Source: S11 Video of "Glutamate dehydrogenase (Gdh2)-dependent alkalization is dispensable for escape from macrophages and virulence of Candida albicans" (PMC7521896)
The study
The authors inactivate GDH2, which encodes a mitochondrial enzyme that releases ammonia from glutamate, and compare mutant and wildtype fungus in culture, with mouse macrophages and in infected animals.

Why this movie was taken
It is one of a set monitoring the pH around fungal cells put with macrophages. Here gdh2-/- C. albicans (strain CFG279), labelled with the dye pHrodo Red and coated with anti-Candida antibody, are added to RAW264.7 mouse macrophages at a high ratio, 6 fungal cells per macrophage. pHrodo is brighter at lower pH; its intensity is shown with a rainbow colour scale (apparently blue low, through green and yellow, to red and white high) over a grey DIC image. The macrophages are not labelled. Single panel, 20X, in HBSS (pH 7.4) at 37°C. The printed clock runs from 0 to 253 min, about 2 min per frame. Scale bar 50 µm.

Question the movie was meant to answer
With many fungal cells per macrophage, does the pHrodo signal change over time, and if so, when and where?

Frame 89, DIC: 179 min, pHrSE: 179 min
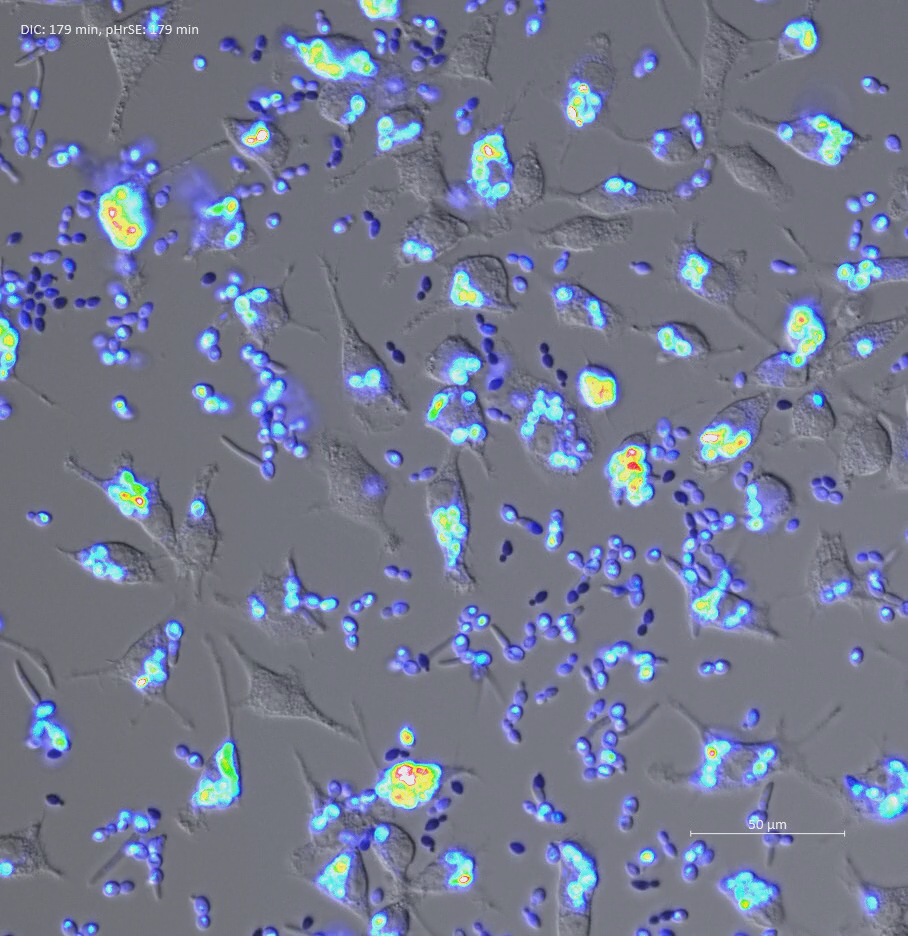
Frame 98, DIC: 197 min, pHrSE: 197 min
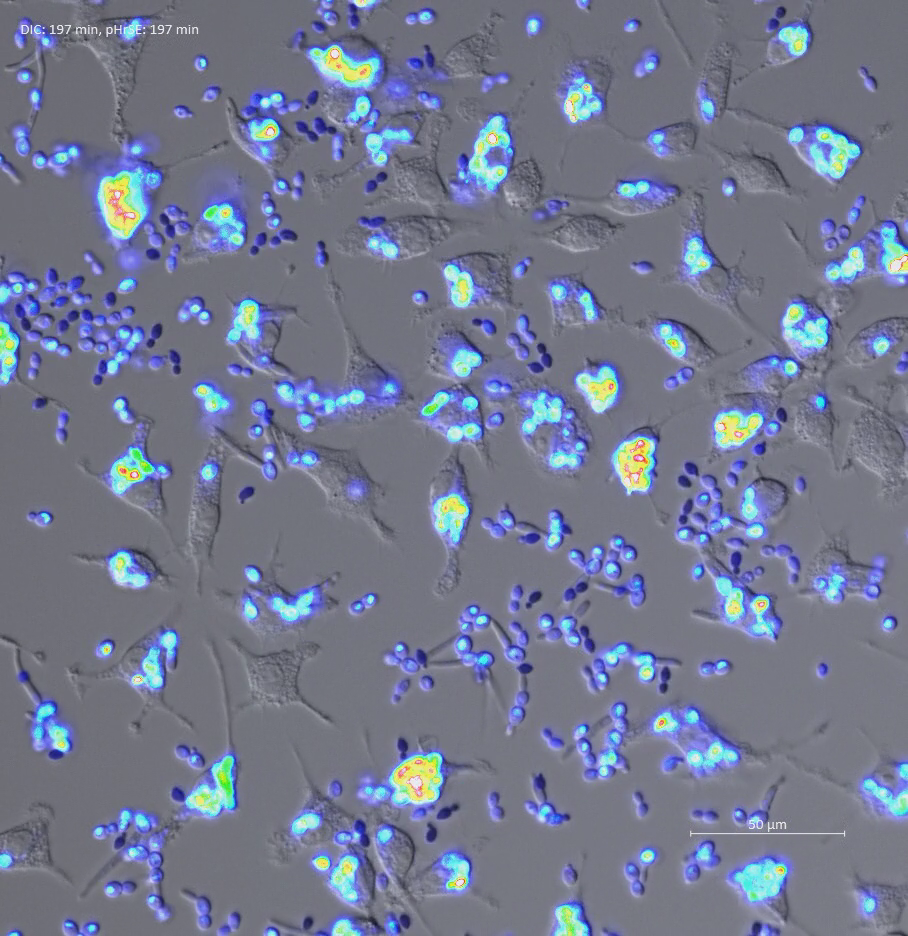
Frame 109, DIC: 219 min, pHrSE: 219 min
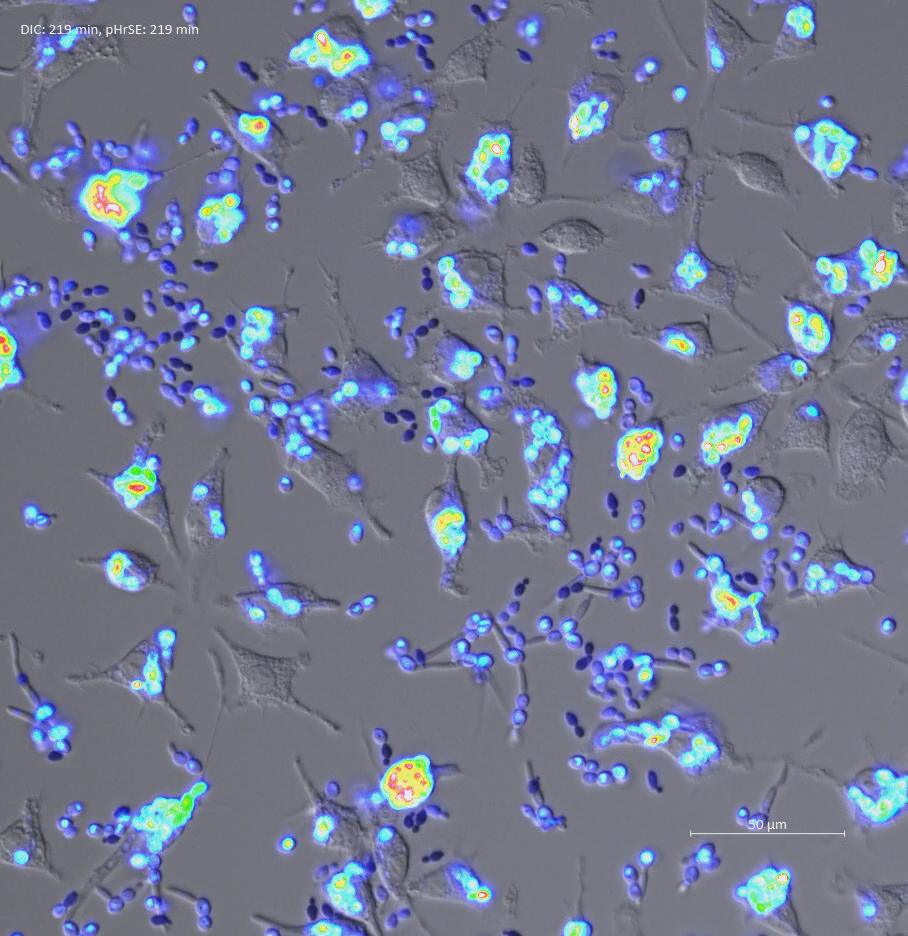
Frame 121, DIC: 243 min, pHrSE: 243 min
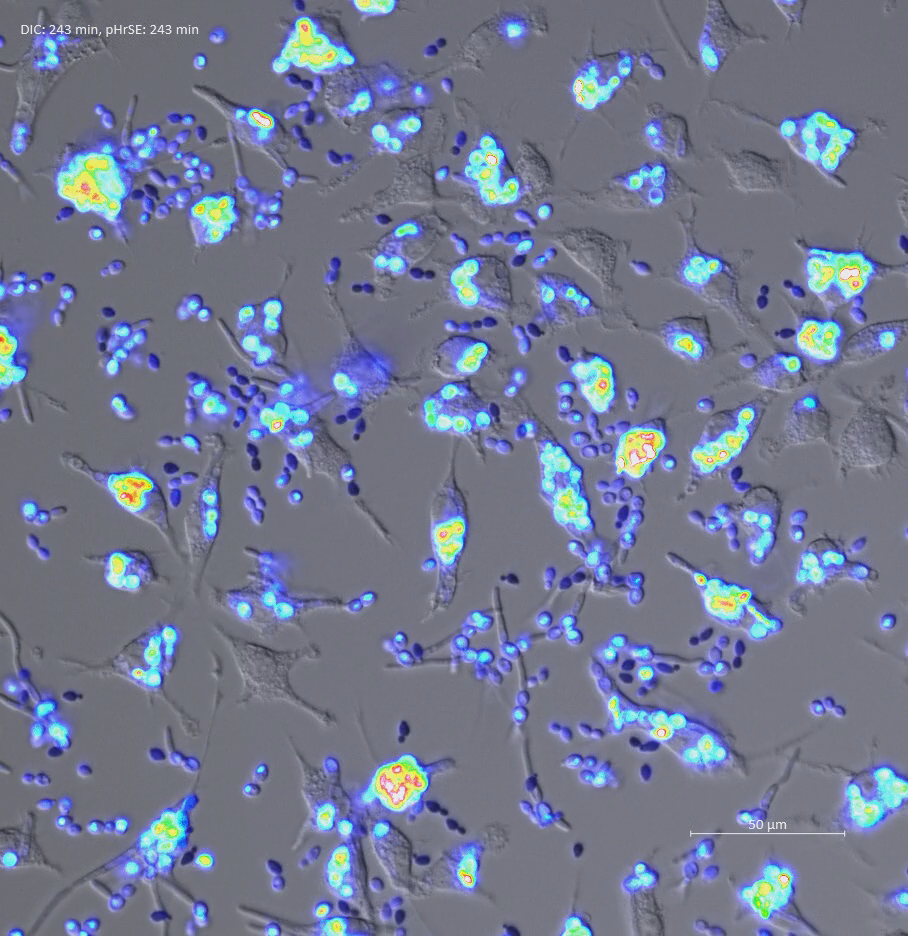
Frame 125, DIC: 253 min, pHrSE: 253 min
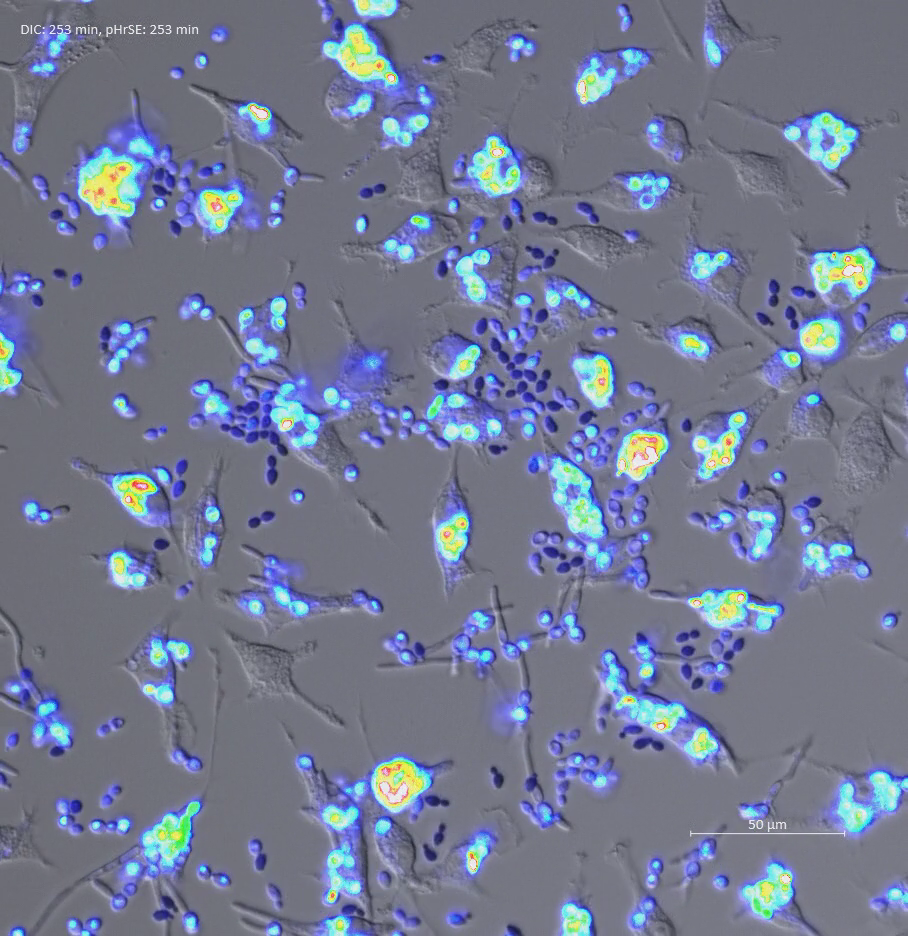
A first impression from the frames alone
One chain of fungi loses its acid signal and regains it while other cargo in the same macrophage stays bright. Seen: the chain is bright to about 231 min, close to free-fungus dimness by 237-239 min, and bright again by 247-249 min, while other yeast in the host stay bright. Recovery rules out permanent dye loss. Sharp outlines argue against focus. Established: phagosomes holding growing C. albicans can leak protons and reseal. Inference: a leak with repair, or brief reopening of an incompletely sealed phagosome to the neutral medium. It happens in a mutant lacking Gdh2, so ammonia from that enzyme is not needed for a local pH rise.

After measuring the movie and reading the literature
Swallowed fungal chain briefly loses, then regains acidity
Inside one mouse macrophage, a three-cell chain of Candida that had been bright with an acid-sensing dye for over an hour and a half went almost as dim as before it was swallowed and recovered within about 15 minutes while neighbouring fungi stayed bright, and one chain in the wildtype movie did the same repeatedly; a brief loss of acidity in that one compartment is likely but was not tested.

The decisive tests cannot be run: there is no raw channel, z-stack, second dye or damage marker. What follows is 1 chain in S11 and 1 in S10.

In S11 three dark, uniformly stained fungal cells are taken up by a slender macrophage at about frames 60-63. Within a few frames they turn from navy to green, the expected acidification, and are green in the frames sampled from 66 to 114. The chain then dims, first partly at 115 and then almost to its pre-uptake colour at 118, stays dim to 121 and is green again by 124-125. The tip score runs 0.56 at uptake, 2.86 at frame 114, 0.90 at 118 and 2.71 at 125, the other two cells nearly in step. The observation is confirmed.

Simple artefacts fit poorly. Individual yeasts in the same host stay green to yellow, the whole-field lit area is flat, and drift is small. The outline is crisp and light is lost rather than spread, unlike the haloed defocus dip in S12. Against this, lit area in the host off the chain falls by about half before partly returning, and focus cannot be excluded.

One wildtype chain in S10 dims and recovers three times, at frames 72, 75-76 and 94-97, next to a yeast that stays bright; its outline is less sharp in the last dip. No such sharp event was found in S6, S7, S9 or S12, though the screen is weak and only 12 of 31 S7 candidates were viewed. The event is therefore not tied to loss of Gdh2, and the mutant event did not repeat in another mutant movie.

The best reading, inferred, is a transient leak or opening of that compartment followed by re-acidification. Ionophores, which abolish proton gradients, dim such phagosomes within 5 min (S8 Fig), and recovery takes about as long as the first acidification. Tear and brief opening to the medium cannot be told apart; a side bud lies at the host margin during the dip. Hyphal stretching is not directly supported, since the chain does not measurably lengthen.

This is mostly known biology. Westman and colleagues reported pH flashes, some repeated, in the same macrophage line at about 3 h and read them as tears with repair. The source paper plots dips in another mutant phagosome, ascribes those in the bracket to focus, and holds that phagosomes stay acidic, contrary to Westman. What is left as new is small: one sharp dip in the mutant in a chain not seen to elongate, with one wildtype chain doing likewise, in movies whose authors do not mention it. No rate or strain comparison follows.

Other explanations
Focus or tilt of the chain, about 12%: the authors use it for S12, and S12 frame 100 shows a broad halo; S11 outlines stay sharp and summed light falls, but only a z-stack could exclude it. | Brief reopening of an incompletely sealed phagosome to pH 7.4 medium, about 30%: a side bud lies at the host margin in frames 118-122, the tip sits in a thin tail, and the low cell lit last after uptake; against, over 90 min of stable brightness and no visible exit. | V-ATPase pause or fusion with a newly formed, less acidic phagosome, about 10%: the host was taking up yeasts around frames 100-116; untested. | Replacement by another dim chain, under 2%: shape, length and contacts are continuous. | Bleaching, dye loss or display rescaling, under 2%: signal recovers and the field is steady. | Fungal ammonia from another route, under 5%: abrupt, reversible, confined to one compartment.

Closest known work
PMC6134096 (Westman 2018 mBio; opened), nearest: pH flashes in C. albicans phagosomes of RAW 264.7 cells about 3 h after infection, some repeated up to 6 times, read as tears and repair during hyphal growth and independent of candidalysin. Same: species, macrophage line, time, reversibility, repetition. Differs: ratiometric dye every 5 s, wildtype and ece1-null, growing hyphae. Left as new here: 1 gdh2-/- event, in a chain with no measured elongation, that is near-complete and lasts about 10-15 min. | PMC7713255 (opened by keyword): calcium-triggered lysosome insertion preserves phagosome integrity. | PMC10581180 (opened by keyword): repair machinery on expanding phagosomes. | PMC5897098 (not opened; abstract): incompletely sealed phagosomes on long hyphae. | PMC7507578 (not opened; abstract): LRRK2/Rab8A/CHMP4B endomembrane repair. | PMC7521896: the source.

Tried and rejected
A search for dim dark cells inside bright hosts missed the known event; loosened, it flooded with free fungi touching hosts; both discarded. Bright area per host recovered the known event at frame 119 and was checked by eye: of 11 candidates in S11 only the known event, of 10 in S10 two from one chain and one small cell, of 5 in S6 none. S7 re-run at a lower threshold: 0 sharp events among 12 viewed of 31. S12 rejected as defocus. Growth as trigger: no elongation measured.

